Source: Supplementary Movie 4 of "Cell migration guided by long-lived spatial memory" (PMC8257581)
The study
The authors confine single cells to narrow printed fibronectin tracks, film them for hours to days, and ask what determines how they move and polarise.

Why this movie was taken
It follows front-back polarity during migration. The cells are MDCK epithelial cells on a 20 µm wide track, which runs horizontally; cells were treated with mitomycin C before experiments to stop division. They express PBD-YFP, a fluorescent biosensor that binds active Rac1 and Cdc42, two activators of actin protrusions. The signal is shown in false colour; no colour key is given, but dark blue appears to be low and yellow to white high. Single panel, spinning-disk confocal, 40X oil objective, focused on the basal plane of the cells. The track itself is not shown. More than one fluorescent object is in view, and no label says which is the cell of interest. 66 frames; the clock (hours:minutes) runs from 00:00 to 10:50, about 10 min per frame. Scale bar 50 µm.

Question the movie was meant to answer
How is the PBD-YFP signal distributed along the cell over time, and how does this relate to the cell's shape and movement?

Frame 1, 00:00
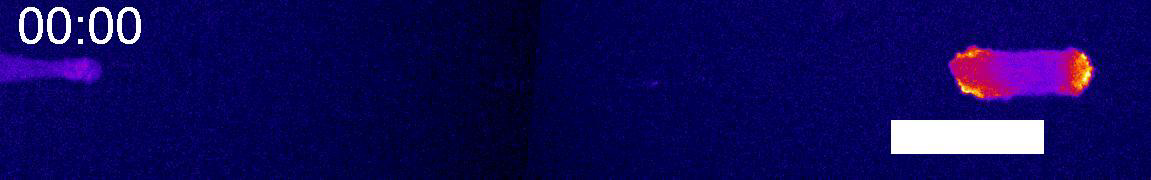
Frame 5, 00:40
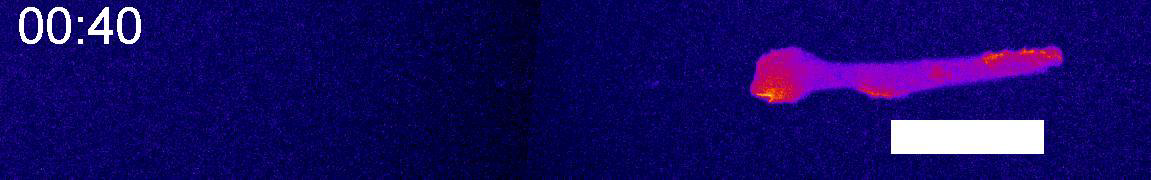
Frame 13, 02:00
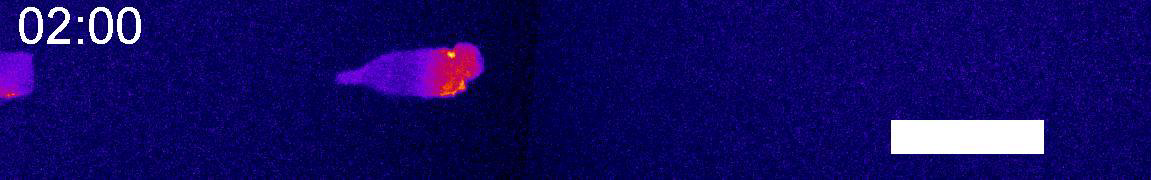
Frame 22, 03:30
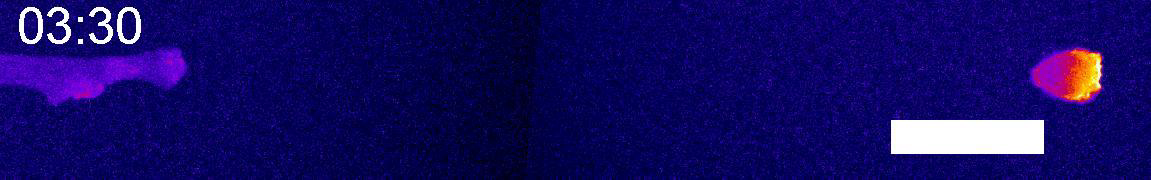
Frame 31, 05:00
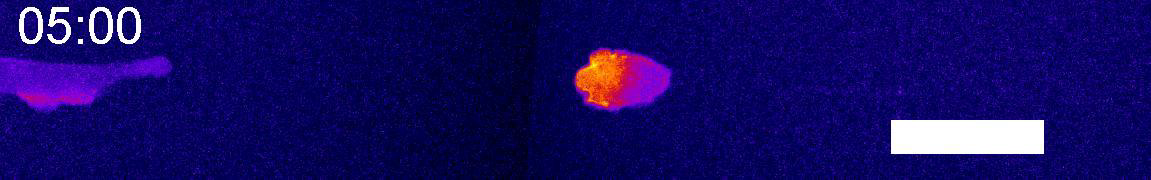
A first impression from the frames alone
Two separated cells reverse in the same direction at nearly the same times. Frames: the neighbour's visible end and the bright cell share direction through most of the movie. Both go away from the scale-bar side at 00:00 to 00:30 and toward it at 01:50 to 03:30. Both have little net advance around 03:40 to 04:10. Both go back by 05:00 to 05:30, return from about 05:40 to 07:40, and go back again after 07:50 (bright cell) or about 08:10 to 08:20 (neighbour). The third cell and follower, when they appear, also move in the bright cell's direction. No contact is visible at these turns. The notes treat each turn separately and do not raise this concordance. Inference: possibilities are a shared external cue (flow, temperature, medium gradient), long-range coupling through substrate or secreted factors, an unseen chain of contacts, similar intrinsic periods, or chance. The speeds differ, so simple stage drift does not explain it.

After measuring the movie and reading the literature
Neighbouring cells seem to turn together; cause unknown
In one movie a crawling cell and the visible tip of a neighbouring group moved the same way in 36 of 43 ten-minute steps, but only three turns can be compared, the group's rear moved the opposite way for 40 minutes, and the cells came into contact near the end, so signalling at a distance is not shown.

What could not be tested comes first: this is one bright cell and one neighbouring group in one movie, with three comparable turns. No other movie offers a usable pair, and no cause was tested.

Epithelial cells on narrow printed tracks shuttle back and forth. The first reader saw a bright cell and a dim neighbour reverse together without touching. I traced all edges. The neighbour's visible tip and the bright cell share direction in 36 of 43 usable ten-minute steps, with at most about ten minutes of lag. That is not common by chance: 1-4% of simulated equal-period pairs match as well, and so do 7 of 1,020 overlapping windows from unrelated cells in other movies. Both figures flatter the claim, because the pattern was picked after it was seen.

Other measurements go against two cells turning as one. The neighbour is a group: a second cell enters at 06:00, catches the first, and both spread. The group's rear edge then moves left in 4 of 4 steps while tip and bright cell move right. Between 08:50 and 09:10 the tip advances toward the oncoming bright cell. By 09:20 the gap is 3 µm and the tip then retreats fast, which needs no distant signal. At the matched turns the gap was about 68-279 µm with no convincing bridge.

Drift is unlikely: a speck stays still while the cell moves.

The bright cell seems to follow its own rule. It turned at 316 and 296 px on the left and reached 1134 and 1135 px on the right, as expected if cells turn at the edge of ground already visited, the paper's account. On its third leftward run it passed its old limit after the neighbour had covered that ground. Shared footprints would explain this, but so would following a retreating neighbour; it is one event.

I favour independent oscillation with a chance phase match plus later contact, at about 60%. Contact chains (17%), distant coupling (10%) and a shared cue (8%) remain open. In Movie 1 an intruder comes and goes while a static resident stays put: 0 of 1, a weak negative.

The paper's Fig. 1i shows this cell and part of the neighbour without comment; Supplementary Fig. 1e plots only the bright cell. The nearest papers opened cover own footprints (source), collisions on stripes and interaction through soft gels. Left over is the timing of one pair, which needs many pairs with randomised pairing before it means anything.

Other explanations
1. Contact or chain effects, including off-screen cells (about 17%). For: collision within the group at 06:10-06:40; contact or near-contact at 09:20 followed by fast tip retreat. Against: no contact or bridge seen at the 3 matched turns. Off-screen part untested.
2. Long-range secreted or mechanical coupling (about 10%). For: near-zero lag; match uncommon among unrelated cells. Against: opposite motion of the group's rear (4 of 4 steps) and of the tip at f54-56; PBD-YFP tracks were on glass coverslips, described with a thin PDMS layer, where elastic coupling over 100 µm is not expected (inference; stiffness not given). Secretion untested.
3. Shared external cue, e.g. flow or temperature (about 8%). For: a third cell also moves left from 09:10, its follower from about 10:00. Against: same opposite motions; the authors say external cues could be excluded. Methods state temperature control for the phase-contrast microscope and mention no perfusion in the passages read. No logs.
4. Drift or display artefact (under 2%): static speck early on, unequal and opposite motions.

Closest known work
Nearest: PMC8257581 (source; opened). Same bright cell, own-footprint turning, and free movement over ground conditioned by other cells. What is left: pairwise timing of one cell and one neighbouring group, which it does not analyse in what I read.
PMC5161303 (passages opened): model and summary of collisions on stripes (reversal, sticking, walk-past, chaining). Covers the contact events, not matched turns without contact.
PMC8077938 (passages opened): model and cited experiments on non-contact interaction through soft gels; different substrate, no synchronised reversals in the passages read.
Not opened, search listing only: PMC3773336 (1D contact-inhibition assay), PMC11062138 (review of 1D migration).
Seven title/abstract searches gave no report of synchronised reversals in separated cells on tracks; full texts outside this index are not covered.

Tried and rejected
Stage drift: unlikely (static speck f1-6, unequal and opposite motions). Whole-film drift by specks: few reliable specks, and the recurrent one at x=770 could be a camera pixel. Repeated frames: none. Bridging process: none convincing; excess in the gap averaged at most 3.3 units, up to about 8 in the highest row, against 7 for a visible neck, so a faint one is not excluded. Chance as a full explanation by real unrelated cells: not supported strongly, 7 of 1,020 windows match. An earlier draft said the matched turns occurred at 65-120 µm; corrected, the range is about 68-279 µm.

